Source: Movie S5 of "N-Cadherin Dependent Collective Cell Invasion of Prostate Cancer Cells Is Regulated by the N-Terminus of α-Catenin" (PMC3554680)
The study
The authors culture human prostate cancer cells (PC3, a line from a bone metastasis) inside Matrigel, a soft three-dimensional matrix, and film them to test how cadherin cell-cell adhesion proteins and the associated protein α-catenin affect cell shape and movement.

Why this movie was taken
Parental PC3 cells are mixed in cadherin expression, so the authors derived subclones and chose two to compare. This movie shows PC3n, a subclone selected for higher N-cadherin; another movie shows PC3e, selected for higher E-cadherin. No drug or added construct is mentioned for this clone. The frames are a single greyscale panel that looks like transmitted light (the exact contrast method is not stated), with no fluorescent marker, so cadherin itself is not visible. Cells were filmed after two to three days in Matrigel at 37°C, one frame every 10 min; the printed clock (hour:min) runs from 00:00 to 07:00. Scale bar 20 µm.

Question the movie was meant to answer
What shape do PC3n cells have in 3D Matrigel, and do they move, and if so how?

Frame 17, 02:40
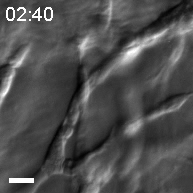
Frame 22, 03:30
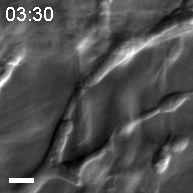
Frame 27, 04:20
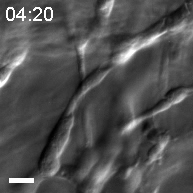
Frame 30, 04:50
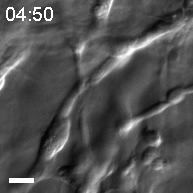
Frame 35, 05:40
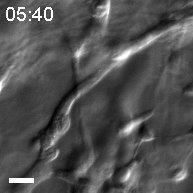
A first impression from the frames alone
Swelling parks on the process for about two hours, then leaves soon after the link thins, and the freed tip shortens, regrows and shortens again. Seen: the swelling grows on the process from about 02:10-03:00, stays within a few µm until about 05:10, then the link thins and parts at 05:20-05:30 and it leaves the field by about 06:00. The remaining process shortens to about 06:00, regrows by 06:30-06:40 and shortens again by 07:00, while the cell body hardly moves. Inference: holding followed by departure looks like an adhesion that stalls a visiting cell until tension wins. The freed process may then be an excitable protrusion with cycles near an hour. An unusual alternative is that the swelling is part of the same cell, nucleated or not, which pinched off. No clear arrival of a second cell is seen because the outer end lies at the field edge.

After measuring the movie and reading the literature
A cell-like body separates; remaining arm briefly regrows
In one event in one movie, a cell-like body on the end of a long cell arm in soft gel moves outward, stays put for about 70-80 minutes, and separates, after which the remaining arm shortens and regrows once; one arm in a sister movie did something similar without any visible separation.

This rests on one separation event in one movie of PC3n prostate cancer cells in Matrigel. Without nuclear, membrane or cadherin labels, or force data, whether two cells are present and why they part cannot be tested here.

What is seen: a process comes into focus from an out-of-focus body at 00:30 and reaches about 60 µm along the axis by 00:50. It thickens into a granular, spindle-shaped swelling. The constriction behind the swelling lies near 34 µm at 03:10-03:20 and 46 µm at 04:00, though two competing minima at 03:30 leave the timing rough; by eye a transverse line marks it from 03:50. It then holds at 46-49 µm until 05:10. The hold is therefore about 70-80 minutes, not two hours. The link's signal falls from 337 at 04:50 to 29 at 05:10 and zero by 05:30, and the swelling leaves the field by 06:00.

The remaining arm shortens from 48 to 26 µm by 05:50, then reads 43 µm at 06:30 and 34 µm at 07:00. The first shortening is clear. The regrowth is visible, but its size depends on threshold at several frames where the tip is faint. The last shortening may be loss of focus. This is not a cycle.

The most likely reading, about 70%, is a chain coming apart: a leading cell joined to the arm of the one behind. PC3 strands are made of spindle-shaped cells with transverse contacts, with N-cadherin at one such contact shown, and the paper calls their adhesion weak. Against it, swelling and arm emerge continuously from one side and two cells are never distinguishable beforehand, so fission or late division stays possible. A visitor from outside is not supported. Adhesion as the cause of the hold and tension as the cause of the break are untested.

The regrowth may need no release: one branch in Movie S2 (parental PC3) disappears from view and returns to about 26 µm within 50 minutes with no visible separation. That is one branch, read by eye. EDTA-treated ends in Movie S3 shorten without regrowing in 30 minutes. The full sequence appears in 0 of 5 other movies opened, and none is PC3n.

The paper uses this movie only for shape and persistent migration (Fig. 2D). The nearest opened precedent is the neural-crest chain, whose contacts are broken and re-established; force-driven breakdown of N-cadherin contacts is measured in neural crest. What remains new is one PC3n example of a known kind. Release of a follower into protrusion is compatible but untested.

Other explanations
For the separation:
(a) Fission of one cell or shedding of a large fragment, about 15%. FOR: continuous emergence from the body side; no nuclei visible. AGAINST: transverse line about 80 min before parting, granular cell-sized body with its own outer process, continued departure.
(b) Late cytokinesis with a thinning bridge, about 7%. FOR: two bodies joined by a link that thins and snaps. AGAINST: no rounding or furrow seen in this cell; not excluded outside the focal plane.
(c) Cell arriving from outside the field, about 5%. FOR: outer end lies at the edge. AGAINST: the constriction shifts outward and the process had grown out first.
(d) Focus or drift artefact, about 3% for the separation; about 30% for the final shortening and part of the tip's first appearance at 00:20-00:50.
For the regrowth: spontaneous tip fluctuation needing no separation, about 65%. In Movie S2 the right-hand branch measures about 27 µm at 00:50-01:00, is not visible at 01:20, and is about 26 µm at 01:40 (read by eye, 13 px = 10 µm). Limits: one branch, parental PC3 rather than PC3n, and it may partly have left focus. It makes regrowth without separation plausible but does not explain why retraction began at the break.

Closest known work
Nearest: PMC3367809 (passages opened). Neural-crest chain contacts are 'sustained, broken and re-established' as filopodia extend and retract. Same kind: hold, break, re-extend. Differs: neural crest filopodia and a computational model. What is left as new is only one example in PC3n cells in Matrigel, with a hold of 70-80 min.
PMC3554680 (source, opened): same cells and gel, weak junctions, EDTA break-up; spontaneous break-up not described.
PMC4552721 (passages opened): forces redistributed to the matrix break down N-cadherin junctions in neural crest; measured there, in 2D collisions; unmeasured here.
PMC5862898 (passages opened): 4T1 cells joined by thin E-cadherin-dependent tethers that restrict departure and retract on calcium chelation.
PMC9997661 (passages opened): leader-led PC3 chains controlled through N-cadherin; the passages read do not mention this sequence.
PMC11378911 and PMC10724141 (abstracts only): Rho-based protrusion-retraction dynamics.

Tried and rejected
Tip tracing before 05:10 runs through the junction or to the field edge, so only 05:10 onward was used. Cumulative DIC thickness was too noisy. Minima before 03:10 were inconsistent and dropped. A period cannot be estimated: one clear trough and peak (the 06:20 dip is a single frame). Two-hour parking: not confirmed. Visitor from outside: not supported. Ten searches found no exact description, but search covers titles and abstracts only, so absence is weak evidence. The Movie S2 comparison was read by eye, not tracked by algorithm.

